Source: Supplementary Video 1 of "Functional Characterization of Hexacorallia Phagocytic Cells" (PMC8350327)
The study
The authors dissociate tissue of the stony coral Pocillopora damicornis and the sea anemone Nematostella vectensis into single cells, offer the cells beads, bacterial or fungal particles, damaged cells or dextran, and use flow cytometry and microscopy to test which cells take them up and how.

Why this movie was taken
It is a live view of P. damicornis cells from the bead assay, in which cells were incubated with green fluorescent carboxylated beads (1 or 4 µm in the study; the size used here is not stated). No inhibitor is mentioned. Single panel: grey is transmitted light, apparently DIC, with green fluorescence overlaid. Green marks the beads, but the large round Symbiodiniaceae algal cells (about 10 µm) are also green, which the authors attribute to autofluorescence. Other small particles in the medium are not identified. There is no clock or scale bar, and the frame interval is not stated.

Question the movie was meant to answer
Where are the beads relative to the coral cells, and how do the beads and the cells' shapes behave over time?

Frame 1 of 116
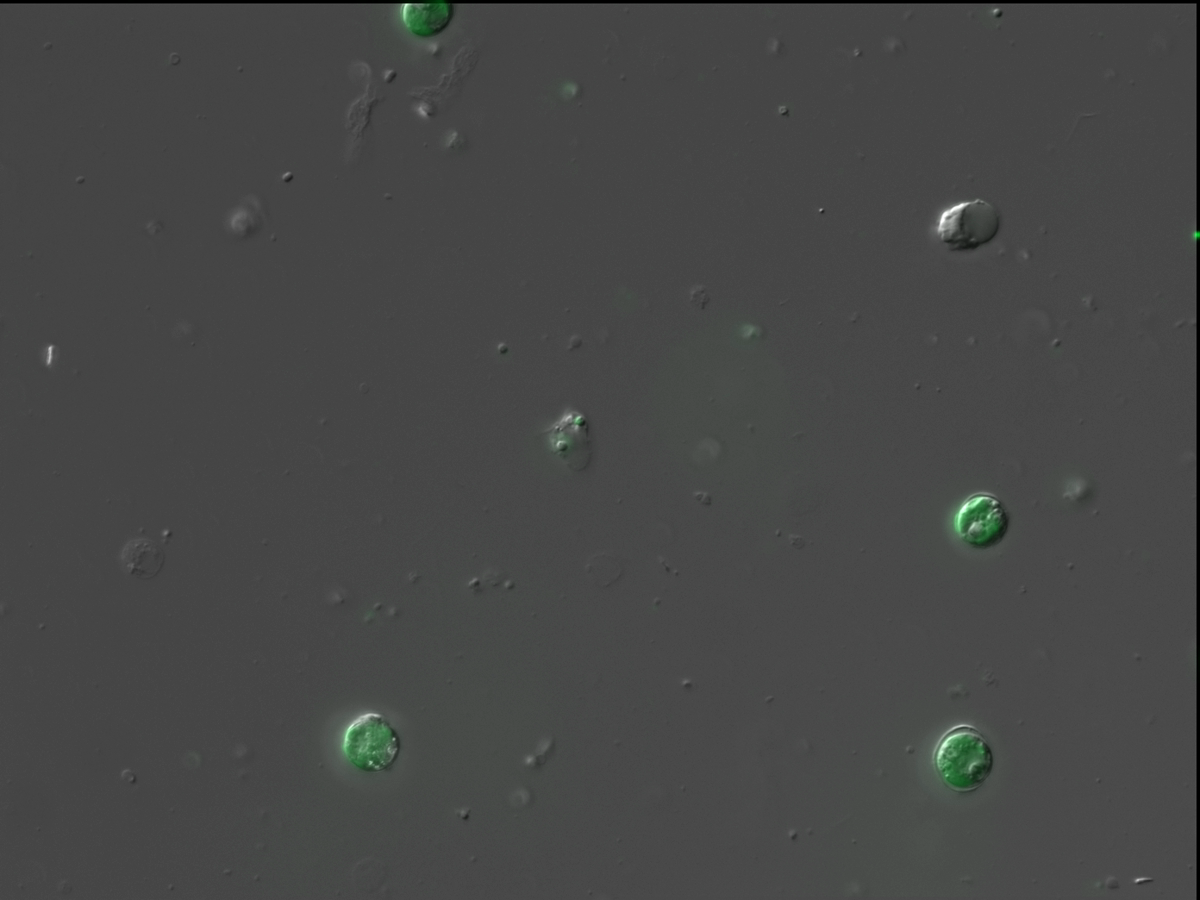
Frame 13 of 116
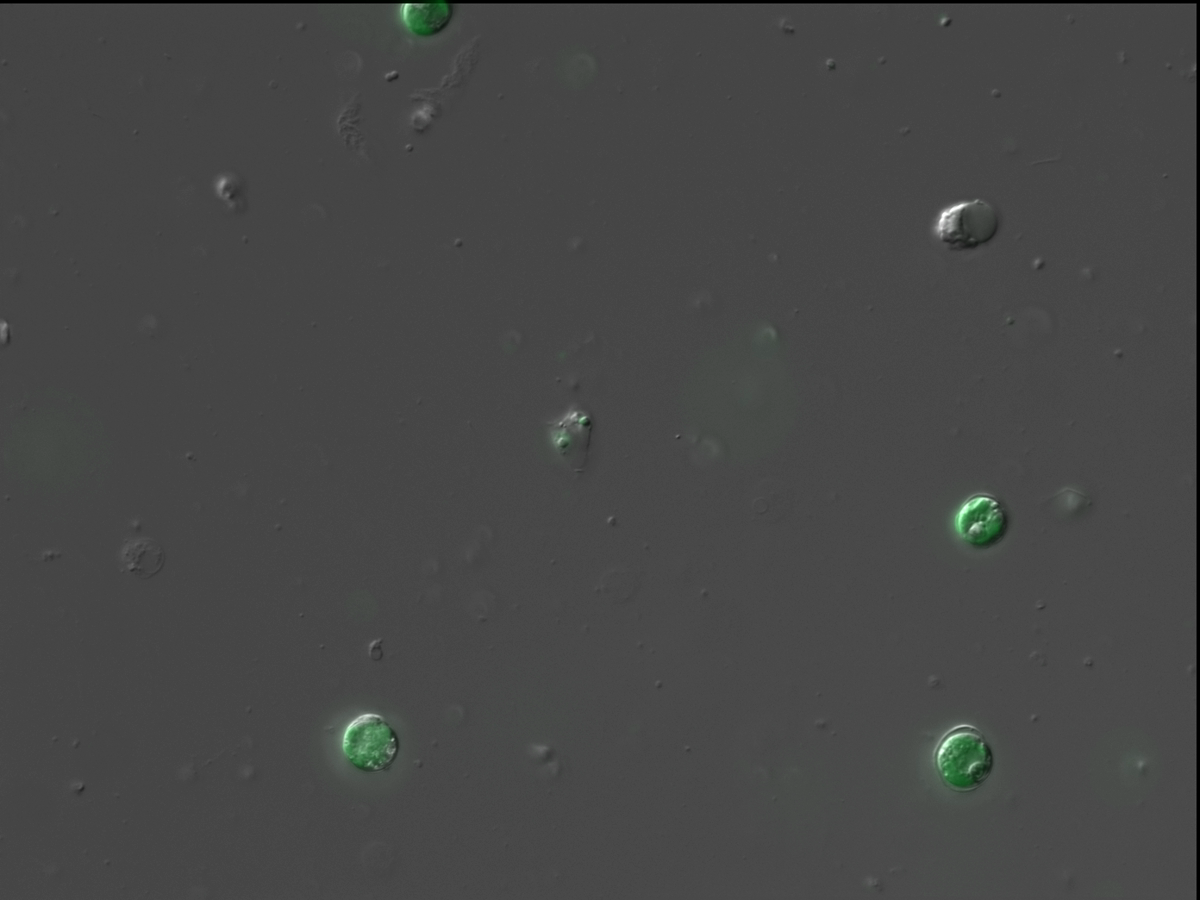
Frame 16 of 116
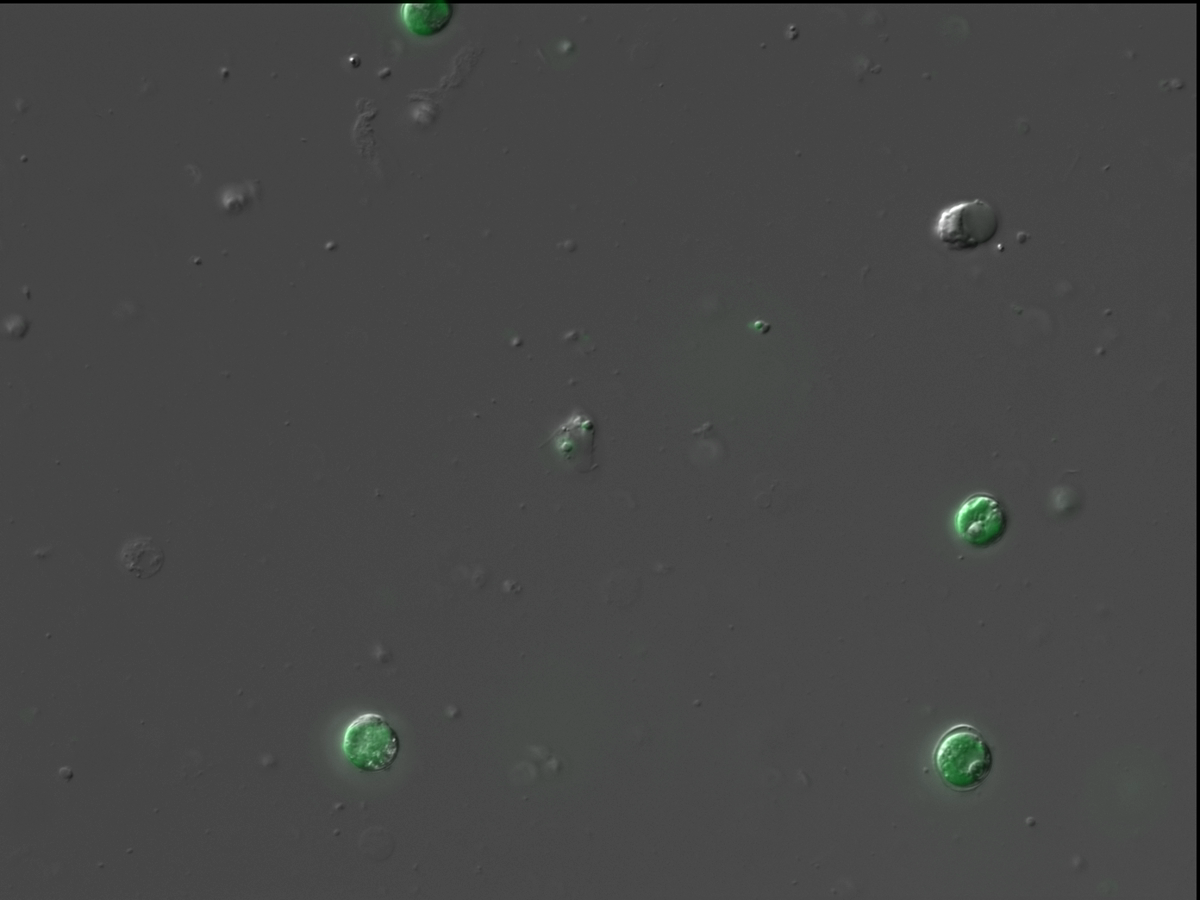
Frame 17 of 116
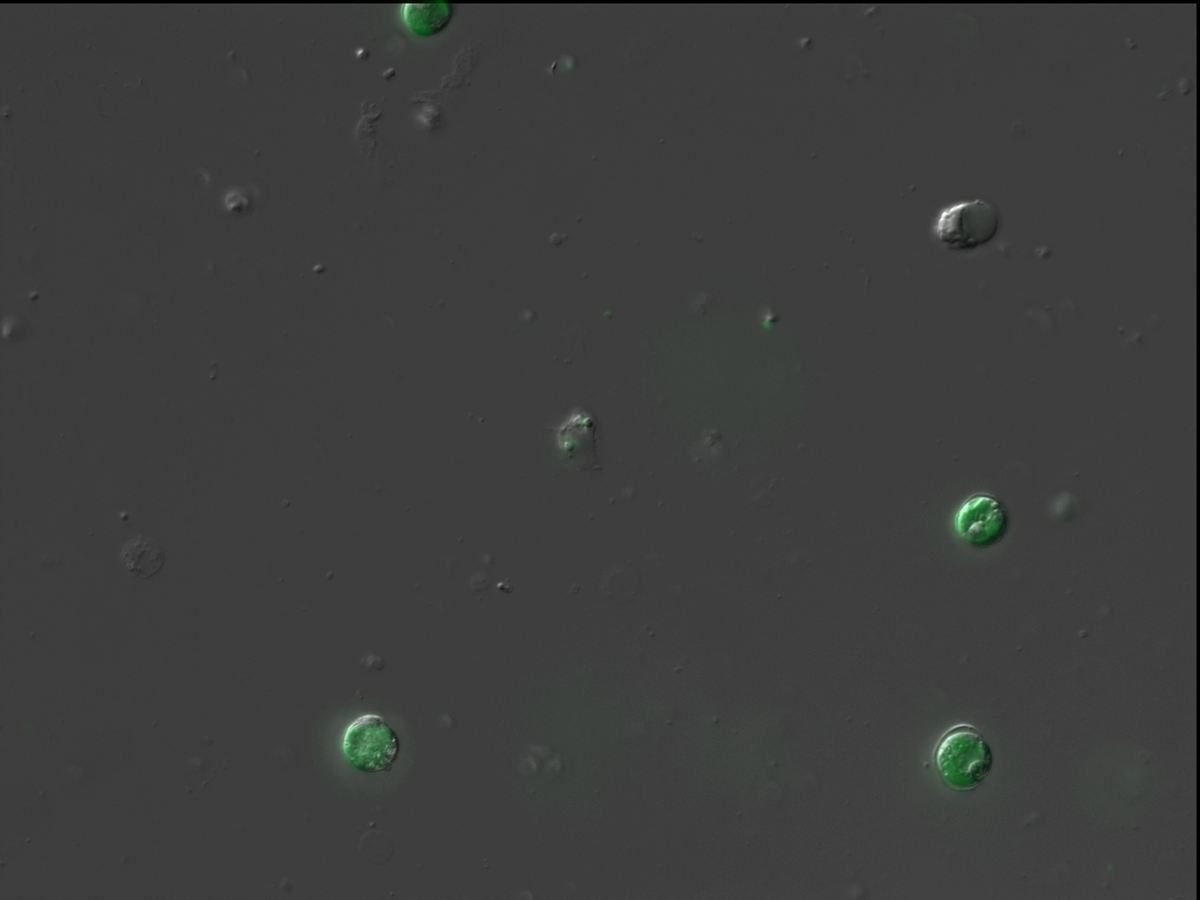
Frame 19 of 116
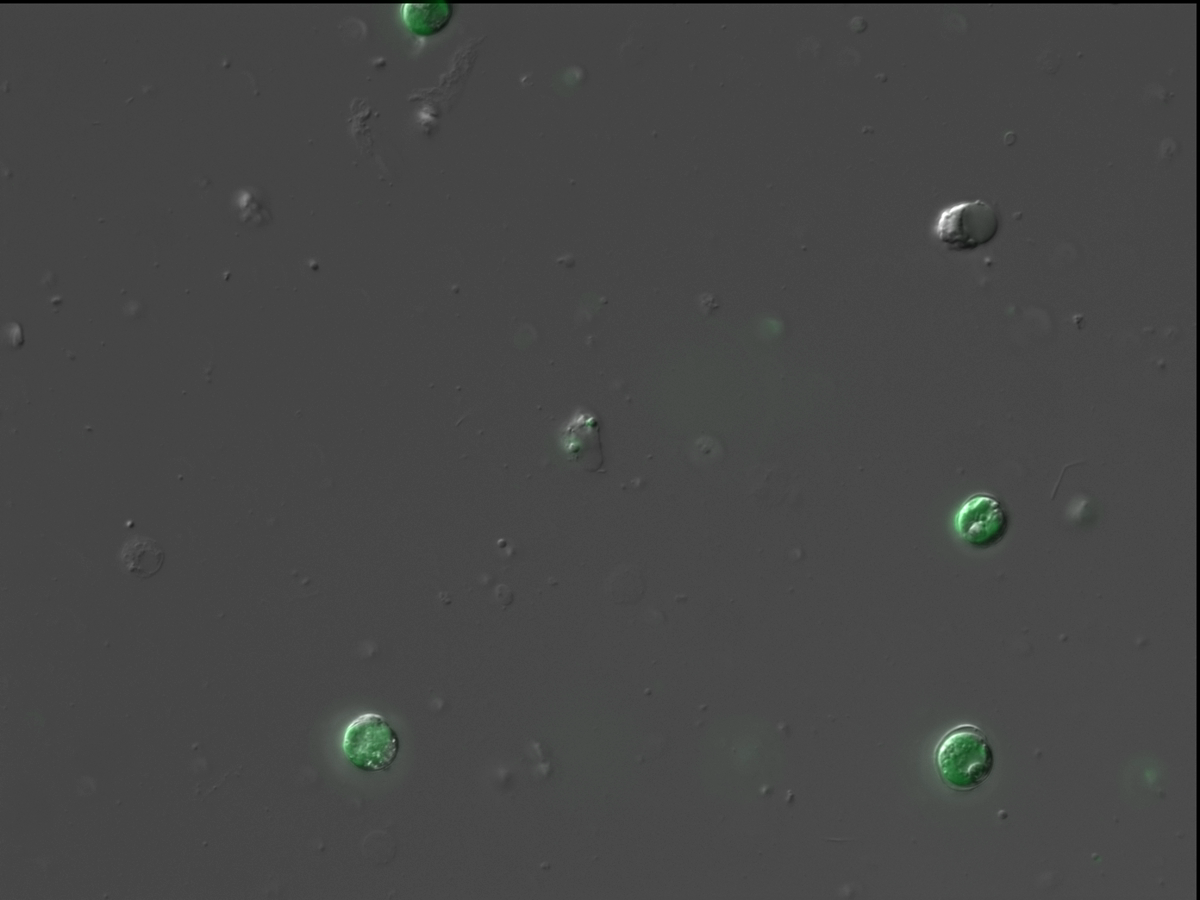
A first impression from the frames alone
The file appears to be one 29-step event shown four times at different focus, not four cycles of cell reshaping. Seen: loose particles, debris strands and the bead-carrying cell return to the same arrangement at frames 30, 59 and 88. Freely drifting particles would not do this. Inference: four focal series are stored end to end. Played straight through, a viewer would see a rhythmic cell that extends, swings and rounds up four times, when it does so once. It also means the file holds unused depth information: the same moment can be compared across four planes, which bears on where the beads lie. The background does not mention this.

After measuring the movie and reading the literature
Four-beat cell movie is one event, stored four times
A published movie in which a bead-carrying coral cell seems to swing and round up four times in fact shows one slow movement, recorded at four focus settings that were joined end to end.

What could not be tested comes first: no metadata, clock or z-step is available, and the paper has no second movie. The claim covers one movie and one cell.

The movie shows a small amoeboid coral cell carrying two green beads among drifting particles. In file order it swings sideways and back four times. The first reader proposed one event stored four times at different focus, and the pixels support that.

Loose particles are the best test, because drifting debris should not return to earlier positions. For 115 of 116 frames the most similar other frame lies exactly 29 away, and never next in the file. The match holds in three areas without the cell and in the cell alone, each above all 28 shifted comparisons. A free bead, a debris clump and a particle return to within 4-6 pixels, against 18-25 for shifted steps. No frames are copies.

The four blocks differ in focus. For four static cells, focus level keeps its order from block 1 to 4 at 28 of 29 steps. The lower bead is brightest in block 4 at 29 of 29 steps, the upper in block 1 at 26 of 29. Opposite trends rule out bleaching or display scaling as the cause of the block differences, and mean the beads lie at different depths. Focus was unsteady, though: steps 1-3 are irregular and later steps drift.

The planes were probably taken in turn. Across the field, block 4 resembles block 1 at the next step more than at its own in 28 of 28 cases, and 1-2-3-4 is the smoothest of 24 orders. Support is weaker in sub-areas (18-22 of 28), and the two cell-bead tracks do not show it, perhaps because bead centres shift with focus. In the interleaved order, the lower bead makes one slow excursion; its power at four cycles falls from 58% to 1%. In the last block the clear lower lobe swings and shortens once.

The paper mentions neither planes nor repetition, and claims no rhythm. Its conclusion does not depend on one. But neighbouring file frames are apparently four exposures apart, so the free bead steps 9.9 pixels in file order and 5.5 interleaved. The paper's bead image stack is for the anemone; for coral it offers trypan blue quenching. This file adds relative bead depth in one coral cell, not proof of uptake.

Plane-by-plane export as the cause is inferred. The finding is real and useful to anyone reusing the movie, but is a familiar file-assembly matter with modest biological interest.

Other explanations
1) Four real movement cycles. Against: loose particles in three areas without the cell recur at the same steps, and 115/116 frames match at lag 29. Under 1%.
2) A clip looped four times. Against: 0 duplicate frames; focus changes in order at 28/29 steps. Under 1%.
3) Periodic flow or stage motion. Against: attached cells move by only a few pixels, while independent particles each match. Under 1%.
4) Four planes captured at one instant. Against: 28/28 whole-field wrap, and free-bead distance grows from 5.3 px (adjacent blocks) to 8.0 (blocks 1-4). For: weaker wrap in sub-areas and none in the cell-bead tracks. About 3%.
5) A single-plane series with wandering focus, wrongly sorted by every fourth frame. Against: same focus order at 28/29 steps for 4/4 static cells. For: focus does wander. About 2%; it would still be one event in the wrong order.

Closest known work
Nearest, opened: PMC8350327 (source). Same movie, cell and two beads; its legend treats it as an ordinary video. New here: frame order, four focus levels and one rather than four movement cycles. PMC8841359 (opened, editorial on that paper): passages read do not discuss the video. PMC9815446 and PMC13319465 (opened by keyword): no match for time-lapse. No erratum found. PMC5427590 (abstract only): software that rebuilds spectral hyperstacks; unrelated to this movie. Flattening a time-by-depth stack plane by plane is a familiar export problem (established knowledge).

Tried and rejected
Thresholded cell area and elongation did not repeat cleanly (area r -0.24 to 0.43, elongation 0.02 to 0.70); the outline threshold shifts with focus, so the cell crop correlation replaced them. The first bead 2 track jumped to bead 1 and was replaced. Bead 2 also dims over time within block 1 (about 40 to 20), from drift, bleaching or movement, not separated. Bead separation in the image changes with plane (23.5 to 29.2 px), so bead centres are focus-dependent and bead distances between planes are not pure motion. A frame interval of about one second per exposure from free-bead motion assumes 1 micrometre beads and 0.186 micrometres per pixel; a guess only. Frames 17, 18 and 25 are darker. Absolute depth and internalization are not claimed.

